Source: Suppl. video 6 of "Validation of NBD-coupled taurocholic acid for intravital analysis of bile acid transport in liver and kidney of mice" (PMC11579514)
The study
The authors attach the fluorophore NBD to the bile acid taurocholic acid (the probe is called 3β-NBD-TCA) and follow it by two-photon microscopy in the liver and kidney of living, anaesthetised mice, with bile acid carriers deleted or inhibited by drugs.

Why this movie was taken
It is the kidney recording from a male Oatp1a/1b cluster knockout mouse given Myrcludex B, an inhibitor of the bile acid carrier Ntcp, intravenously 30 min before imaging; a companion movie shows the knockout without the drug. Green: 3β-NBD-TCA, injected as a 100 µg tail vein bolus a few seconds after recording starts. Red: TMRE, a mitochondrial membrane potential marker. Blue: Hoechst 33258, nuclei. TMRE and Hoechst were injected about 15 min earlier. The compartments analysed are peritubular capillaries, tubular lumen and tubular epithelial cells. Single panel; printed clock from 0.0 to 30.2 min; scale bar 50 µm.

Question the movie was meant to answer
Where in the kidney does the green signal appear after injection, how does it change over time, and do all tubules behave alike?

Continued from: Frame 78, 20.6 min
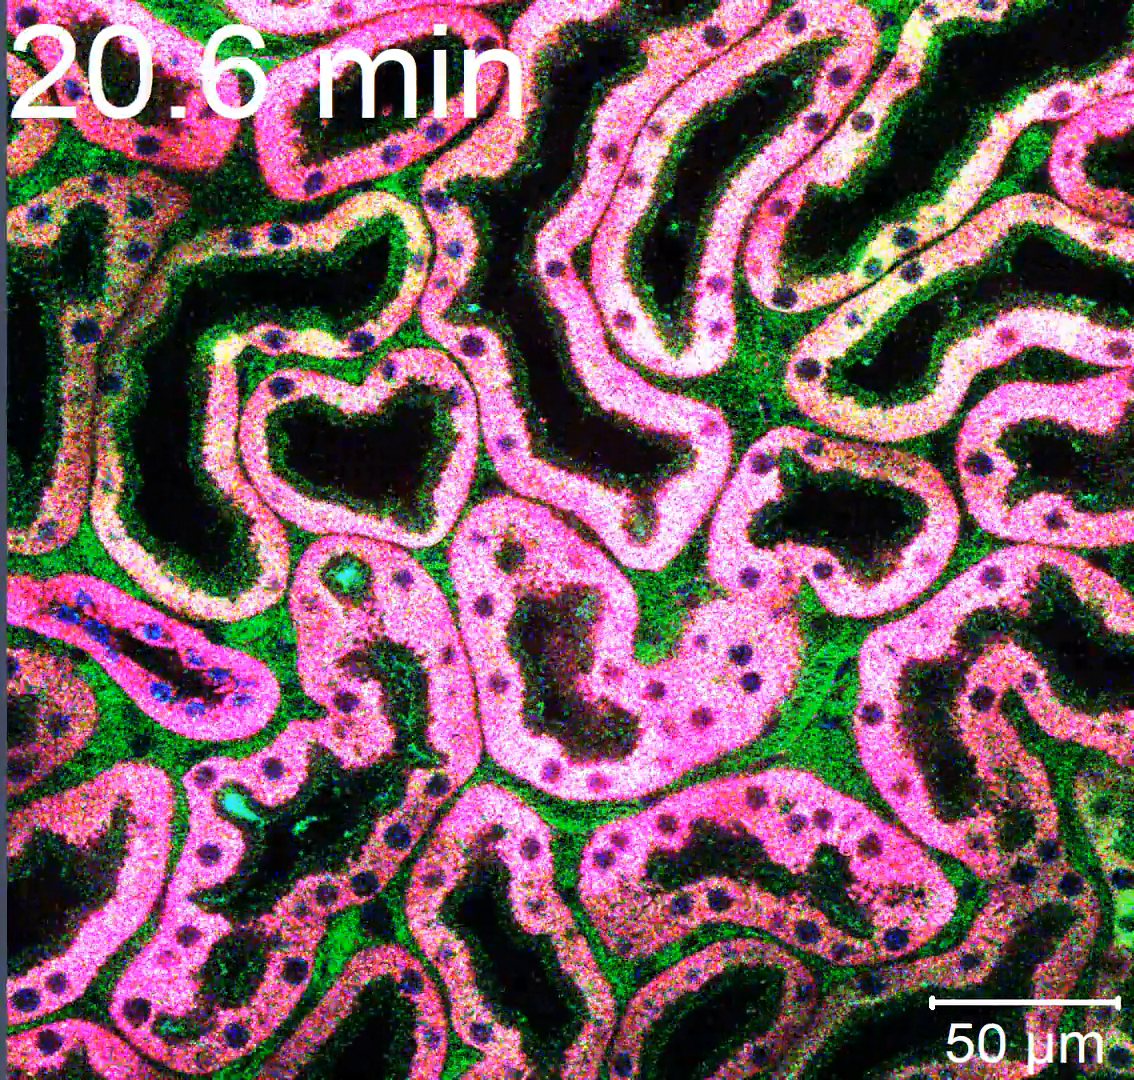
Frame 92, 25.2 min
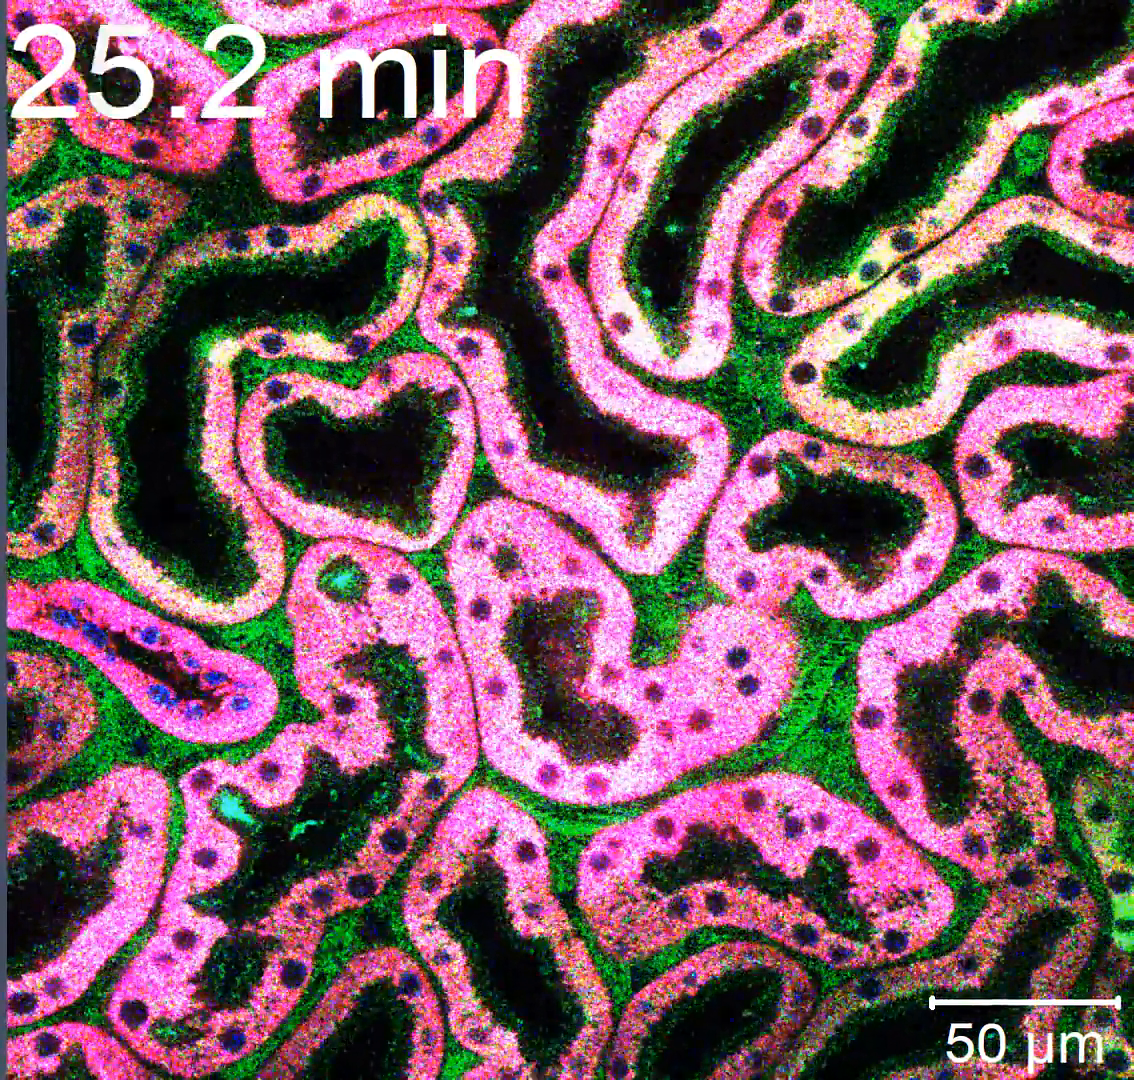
The cortex now shows two behaviours at once: early-loading tubules hold or slowly lose 3β-NBD-TCA, while those near the field's edge are still creeping upward. The curved tubule's wall and rim stay level or slightly lower than at 20.6 min. The edge tubule, the loop beside it and the hairpin-shaped tubule gain roughly another tenth or less and are now the most probe-rich epithelium in the main field. They gain while capillary probe eases, so these cells still take in more than they release, or bind it tightly.

The capillaries between tubules show streaks that change from moment to moment, probably red cells excluding the probe, so blood is still flowing and delivering it. Lumen centres remain dark, so filtered bile acid is not visibly building up in these segments.

The narrow tubule with crowded nuclei shows no gain, although its nuclei have come into a different plane and may make it look slightly paler. TMRE persists throughout, indicating that the cells remain polarized.

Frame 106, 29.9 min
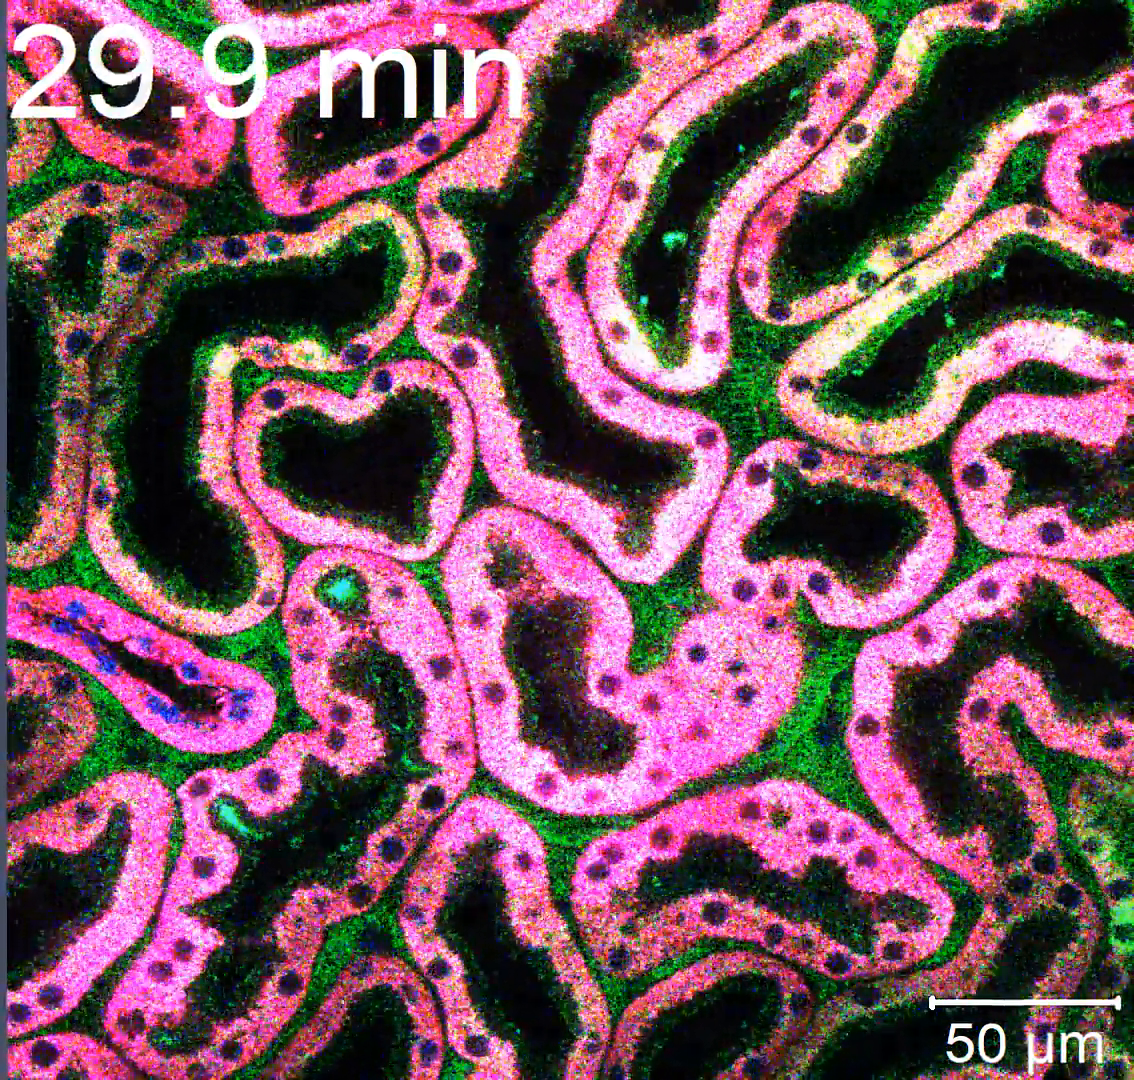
The cortex ends the recording with 3β-NBD-TCA still in plasma and held in the same tubules, but the gains have stopped. The edge tubule and the loop beside it stay near the level they reached at 25 min. The curved tubule loses a little more, and capillary probe also falls slightly. Depth shifts again near the end and lowers several walls together, so only part of that loss can be release from cells. A decline after plasma supply drops would fit export from the early loaders, yet slow release of bound probe would look the same. Apical rims persist, and streaks show that the capillaries still carry flow.

The narrow tubule with crowded nuclei remains dominated by TMRE and has gained nothing. Tubules therefore differ lastingly: probe fills capillaries within seconds, then reaches apical borders within about a minute and epithelia over minutes to tens of minutes, without visible accumulation in lumen centres. Apical recovery of filtered probe remains the likeliest route, but testing ASBT would require blocking it. TMRE persists, giving no sign of mitochondrial depolarization.

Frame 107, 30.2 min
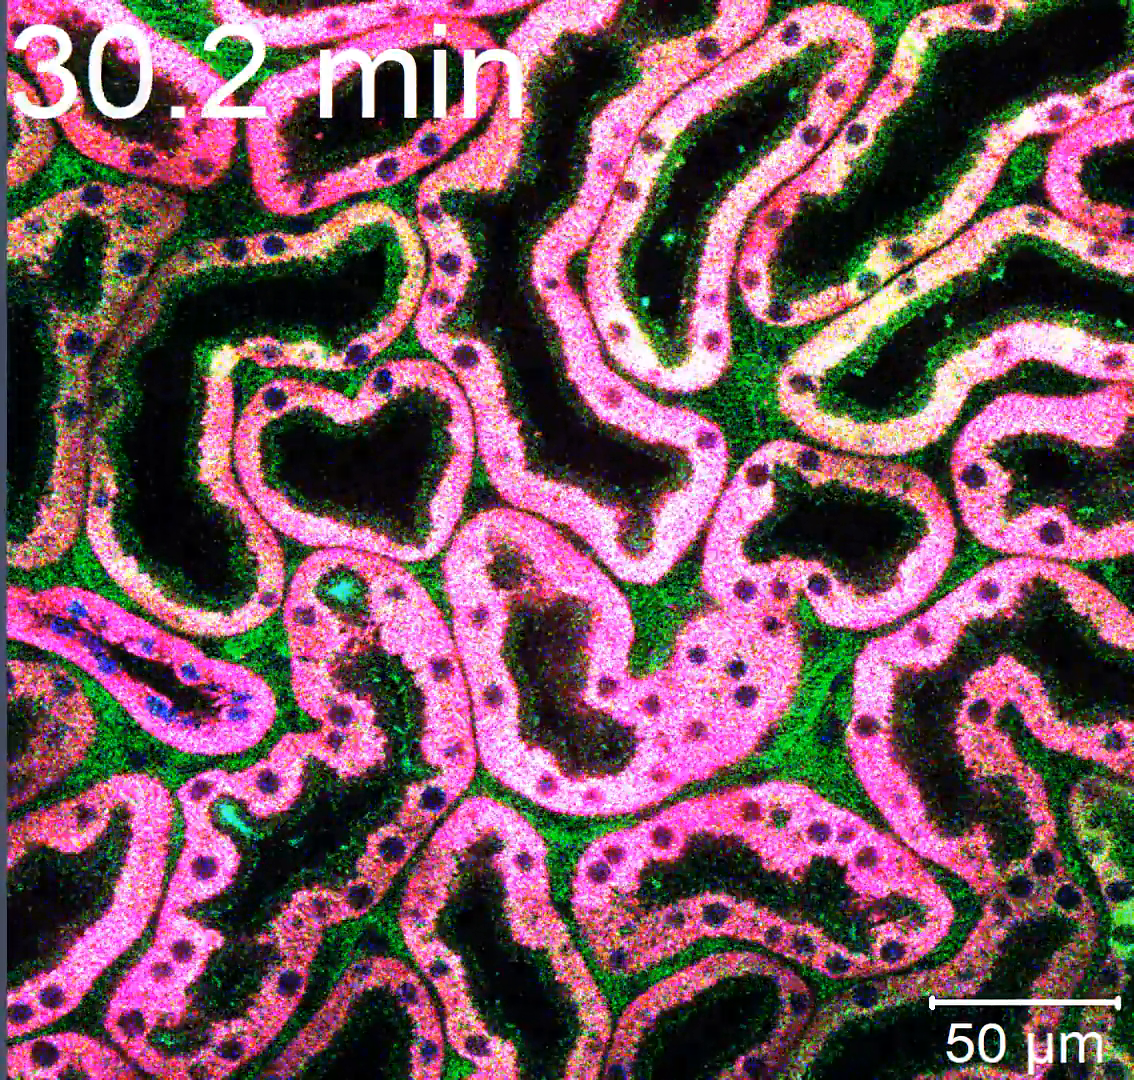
The kidney cortex did not visibly change in these last 18 seconds. Plasma still carries 3β-NBD-TCA between the tubules, and the curved tubule and the one near the field's edge keep their probe-rich walls and apical rims. An unchanged pattern over so short a time is expected for a pool that turns over across minutes, so it adds no evidence for either balanced transport or binding.

The bright deposits in the lower tubule's lumen stay in place and signal in both the probe and Hoechst channels. This fits autofluorescent or doubly stained material lodged there better than concentrated bile acid carried in flowing filtrate. Other lumen centres remain dark.

The narrow tubule with crowded nuclei still shows strong TMRE and no clear probe, so the tubules remain unlike to the end. Persistent TMRE suggests that the epithelium is still polarized, but how each segment handles the probe would need carrier-specific blockade to resolve.

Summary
In this kidney cortex, blood in peritubular capillaries delivers 3β-NBD-TCA, and tubular epithelium faces both that blood and filtered fluid. At 0.0 min the epithelium was TMRE-rich and the capillaries nearly probe-free. Probe reached some capillaries at about 0.2 min and filled the network by 0.3 min, while cells and lumens showed no clear gain. An apical rim, probably brush border, began in the heart-shaped tubule at about 0.9 min and was clear there and in the curved tubule by 1.2 min. In the curved tubule it preceded the rise in the wall.

Loading then spread. The curved and heart-shaped tubules were nearly fully loaded by about 8 min, and the curved one later lost some probe. Tubules near the field's edge reached half their final load only at about 5 to 7 min and kept gaining until about 25 min. Capillary signal fell over the same time to a little over half its 0.5 min level above baseline, so the edge cells gained probe as plasma supply declined. Lumen centres stayed dark, and TMRE persisted as far as its near-saturated display can show. Filtration followed by apical capture, as known for unbound bile acids and proximal ASBT (PMC12440292), is the likeliest mechanism, but this movie does not test the carrier.

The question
The movie answers most of it. Location and order are clear: capillaries within seconds (0.5 min note), apical rims from about 1 min (3.9 min note), then cells over minutes, with the edge tubules still gaining to 25.2 min. Capillary signal declines but does not clear, and no lumen centre visibly fills.

Tubules do not behave alike. The curved tubule loads early and levels off, those near the field's edge load later and further, many show a faint rim and less cell gain, and the narrow tubule with crowded nuclei shows none through 30.2 min. Segment identity and export remain unresolved. TMRE overlap and depth drift limit cell measurements.

The companion recordings help, with one field each. In the knockout without Myrcludex B, capillaries fill but return to baseline by about 9 min, and no lasting rim or cell gain appears. Prolonged blood exposure and kidney loading here therefore fit blocked hepatic uptake. With AS0369, an ASBT inhibitor (PMC12657750), typical wall gain was smaller but rims still formed and a few cells became very bright. The rim alone is thus not proof of ASBT transport.

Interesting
1. Loading moves from tubule to tubule over minutes: rims reached half their maximum at about 2 to 3 min in the heart-shaped and curved tubules, 5 min in the edge tubule and 8 to 10 min in its neighbours. Filtrate should pass along a proximal tubule much faster than this, so early segments may strip probe until they approach capacity, or tubules may differ in supply or carriers. I am confident of the order, not the cause. Tracing connected segments with a filtered dextran and staining ASBT would test it.

2. Epithelium at the lower field edge, opposite the curved tubule, was TMRE-poor before injection and its visible wall turned probe-rich between about 4 and 8 min. An even brighter part entered view from about 10 min. It could be a strongly loading segment, or stressed cells that retain probe. Drift and the field's edge keep confidence low. Imaging a wider field with a viability dye and unmixed channels would help.

3. Nuclei in the narrow, non-loading tubule sit crowded toward its lumen, and no apical rim appears. This may be a distal segment lacking brush border and bile acid uptake. I am confident of the absent uptake, less of the identity. Staining the same field for distal markers and a proximal lectin would decide.

